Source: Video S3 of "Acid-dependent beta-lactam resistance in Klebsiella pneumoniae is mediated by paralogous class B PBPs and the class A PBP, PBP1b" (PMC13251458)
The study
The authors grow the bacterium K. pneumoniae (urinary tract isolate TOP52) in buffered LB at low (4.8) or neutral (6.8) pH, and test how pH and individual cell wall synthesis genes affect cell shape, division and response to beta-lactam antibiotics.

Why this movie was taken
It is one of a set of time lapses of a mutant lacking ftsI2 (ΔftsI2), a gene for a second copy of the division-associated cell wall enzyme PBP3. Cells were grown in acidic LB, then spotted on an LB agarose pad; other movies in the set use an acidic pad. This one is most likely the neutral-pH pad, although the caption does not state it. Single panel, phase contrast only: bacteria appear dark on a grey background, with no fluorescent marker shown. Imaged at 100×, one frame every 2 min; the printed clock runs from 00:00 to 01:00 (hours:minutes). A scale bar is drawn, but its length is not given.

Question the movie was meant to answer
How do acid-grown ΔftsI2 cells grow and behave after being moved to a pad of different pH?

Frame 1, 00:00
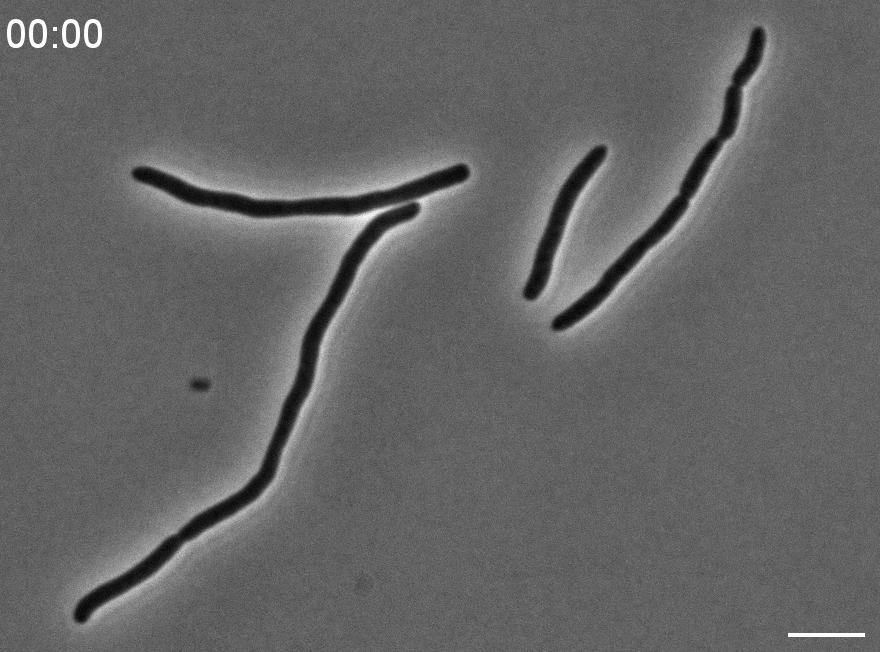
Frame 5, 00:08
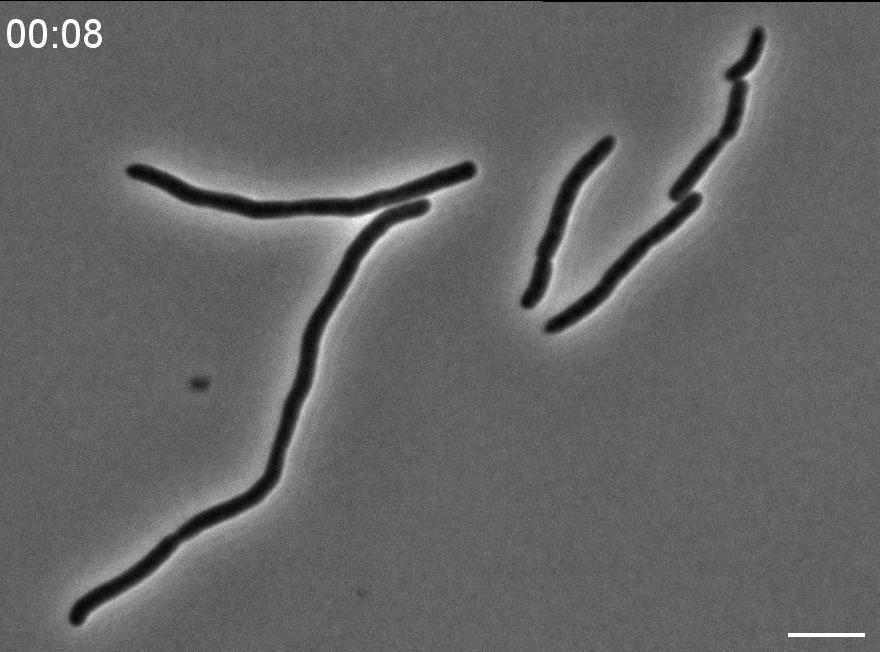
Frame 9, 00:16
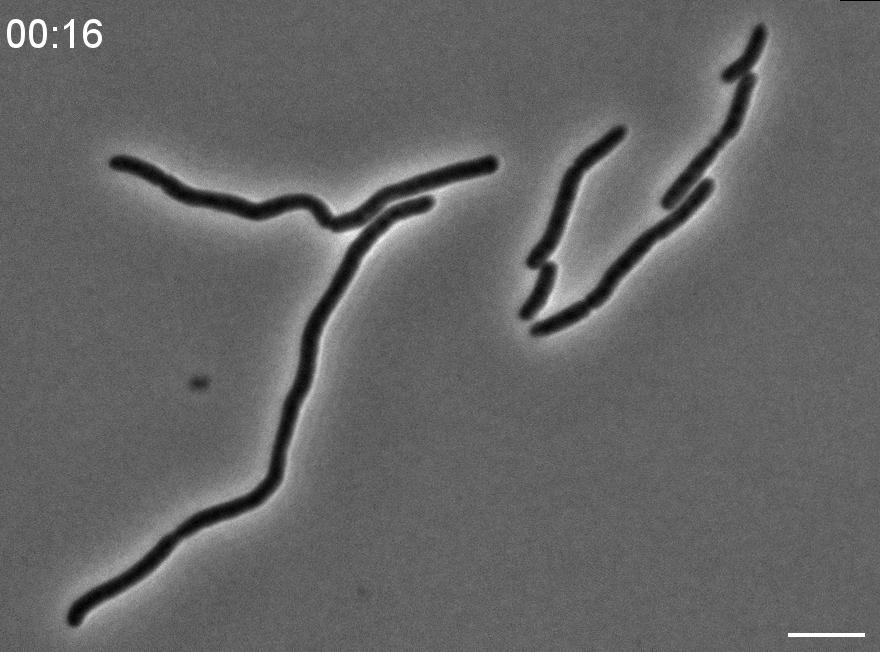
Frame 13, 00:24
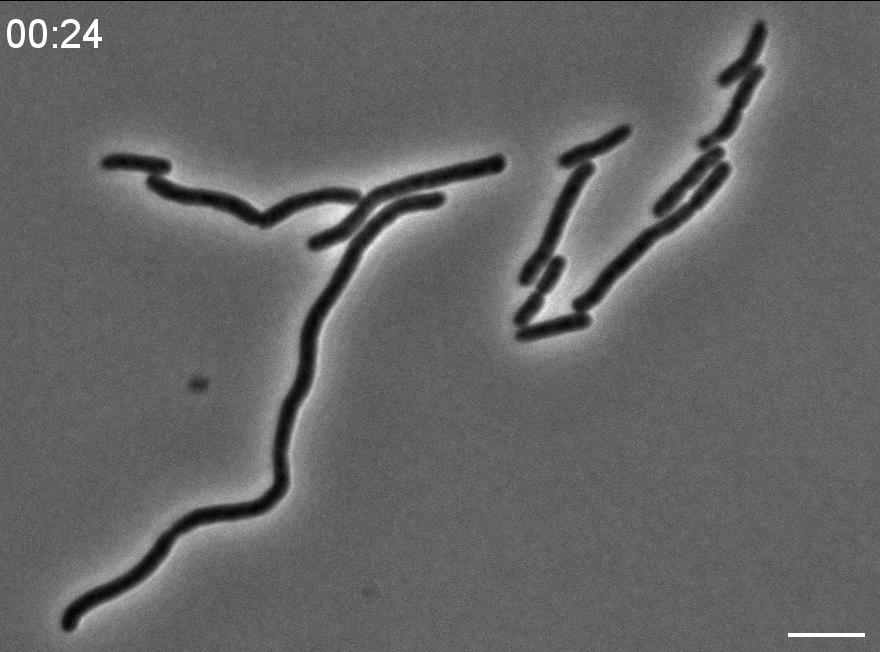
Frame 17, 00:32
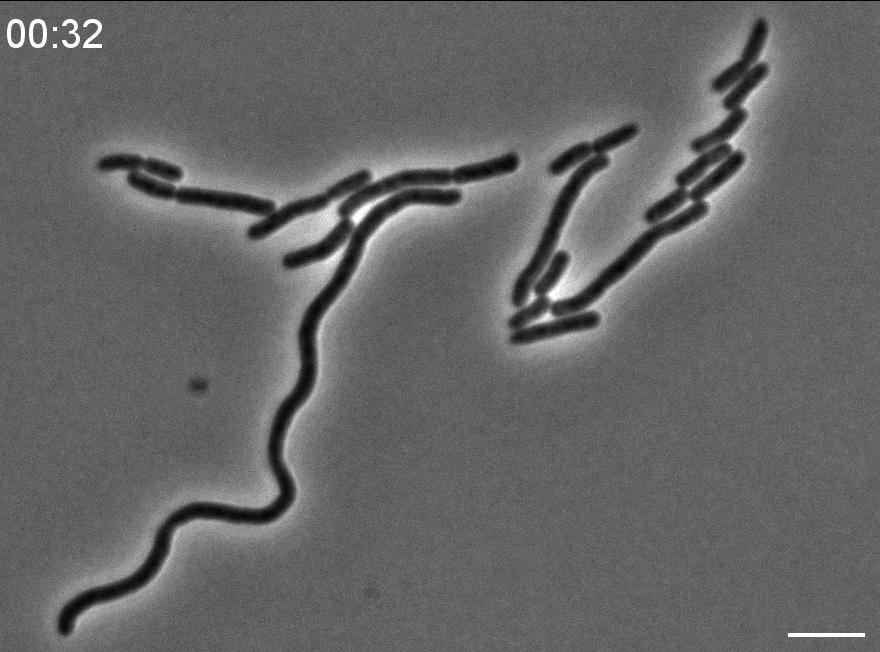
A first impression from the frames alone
Longer filaments resume division later; the longest waits about 40 minutes. Seen: the pre-constricted chain parts by 00:04. The short filament pinches at 00:06 and parts by 00:16. The mid-length upper filament parts at 00:18-00:20. The longest filament shows no clear new site until about 00:38-00:46. All share one pad and stay phase-dark. Inference: recovery may depend on how long a cell was blocked, through limiting divisome protein per length, unsegregated chromosomes, or slower exit from acid physiology. A simple pH switch acting on an already assembled enzyme would be expected to release all filaments together. With four filaments, the order could be chance.

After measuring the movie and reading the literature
Longest filament restarts growth, then division, last
In one field of four acid-grown mutant cells moved to neutral pH, the longest filament was the last to divide, but it also barely grew for its first 20 minutes, so slow general recovery may explain part of the delay and a rule based on length is not established.

What decides the question cannot be run here: there is one neutral-pad field, four cells, and no marker for pH, DNA or the division ring. The cause of the late division stays untested.

Bacteria lacking the acid-specialised PBP3 copy become filaments in acid and divide again at neutral pH. The first reader saw the longest wait longest and suggested that length, or time blocked, sets the delay.

Seen: the longest filament is last. The short one narrows at 00:06, the upper at about 00:12, the lower cell of the chain at 00:14, and the longest at about 00:38-00:46. The ranking is not by length throughout: the chain cell is about half as long as the upper filament and no earlier, contradicting one of three neighbouring pairs. The chain's first parting only completed constrictions present at time zero.

Seen: growth is delayed as well. The longest grows at about 0.25% per minute until 20 minutes, then 1.3%; the break is the same at three thresholds. The upper filament and chain cell speed up at about 8 minutes, to about 2%; the short filament shows no clear lag. A notch stays at 0.23 of the longest filament's length, so both sides restart together. Lasting narrowing follows brisk growth in four of four cells.

Against my reading: the wait after growth restarts is 4-6 minutes in three cells but 18-26 in the longest, so growth lag covers about half its delay. For the first 8 minutes the longest grew no more slowly than the upper filament. On the acid pad a long chain also grew early, so long cells are not simply arrested. I therefore put staggered recovery at 55%, a length effect on division at 20%, and chance at 18%.

The longest filament was not free of constrictions at the start. Its notch was still flagged at 00:58, though not in every late frame, while new sites opened on both sides. One notch cannot tell a stalled site from an inert scar. PI shows no leaky filaments in this field.

The paper reports only that neutral pH restores division. I opened Figs 2 and 6 and the supplement captions; the Fig S5 image could not be opened. The nearest paper I read tested the question in about 100 recovering uropathogenic E. coli filaments: first division took minutes to over 2 hours, with no apparent correlation with length. What is left is a four-cell example of uneven filament recovery in Klebsiella.

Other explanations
1. Length or time blocked delays division itself, by limiting divisome protein or unsegregated DNA; about 20%. For: the longest is last, with 18-26 min left unexplained by growth. Against: the chain lower cell is half the upper filament's length and no faster (1 of 3 neighbouring pairs); 101 UPEC filaments showed no apparent correlation of length with time to first division. Untested: no FtsZ or DNA label.
2. Chance ordering in four unrelated cells; about 18%. For: if order is random the longest is last 1 time in 4. Against: nothing decisive; overlaps with the main explanation.
3. Local effects such as contact or uneven pad pH; about 5%. For: not measured. Against: the upper filament touches the longest and parts at 00:20.
4. Artefact of focus, threshold or drift; about 2%. Against: the 20 min growth break is the same at three thresholds and without frame 3, and the same width method finds the short filament's visible narrowing at 00:06.

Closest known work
PMC9233674 (opened in part) is nearest: UPEC filaments recovering on agarose pads. Same: mixed lengths, growth before first division, pinching towards the ends, rings that form and vanish, about 20% of filaments with later rings closing before earlier ones. It tested this question: first division took from minutes to over 2 h, with no apparent correlation with starting length (Fig 2f, n = 101 for these growth data), attributed to metabolic heterogeneity. Longer filaments were less often viable (means 56 µm viable, 118 µm growing without dividing). Differs: E. coli, filaments from infection and urine. Left as new here: only that similar uneven recovery occurs in Klebsiella ΔftsI2 leaving acid, in four cells.
PMC5061873 (opened in part): E. coli FtsZ-depleted filaments regain division about 40-60 min after FtsZ returns and old potential sites remain usable. Differs: FtsZ loss, population timing.
PMC5736910 (opening of the abstract only): Salmonella PBP3SAL, a similar paralogue.
PMC6884588 (opening of the abstract only): stochastic awakening of persisters enriched by cephalexin filamentation.

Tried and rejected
Length ordering beyond "longest is last": contradicted by the chain lower cell. Division-only delay: growth is delayed too. Longest filament unconstricted at the start: notch at 0.23. Membrane leakage: no PI signal. My own idea that long acid-grown cells simply do not grow: weakened, since the acid-pad chain grew over the first 10 min; that object is several cells segmented as one. Later length fits of the short filament at low thresholds were discarded because the mask splits. Searches for Klebsiella or SOS-type length-dependent recovery found nothing closer.

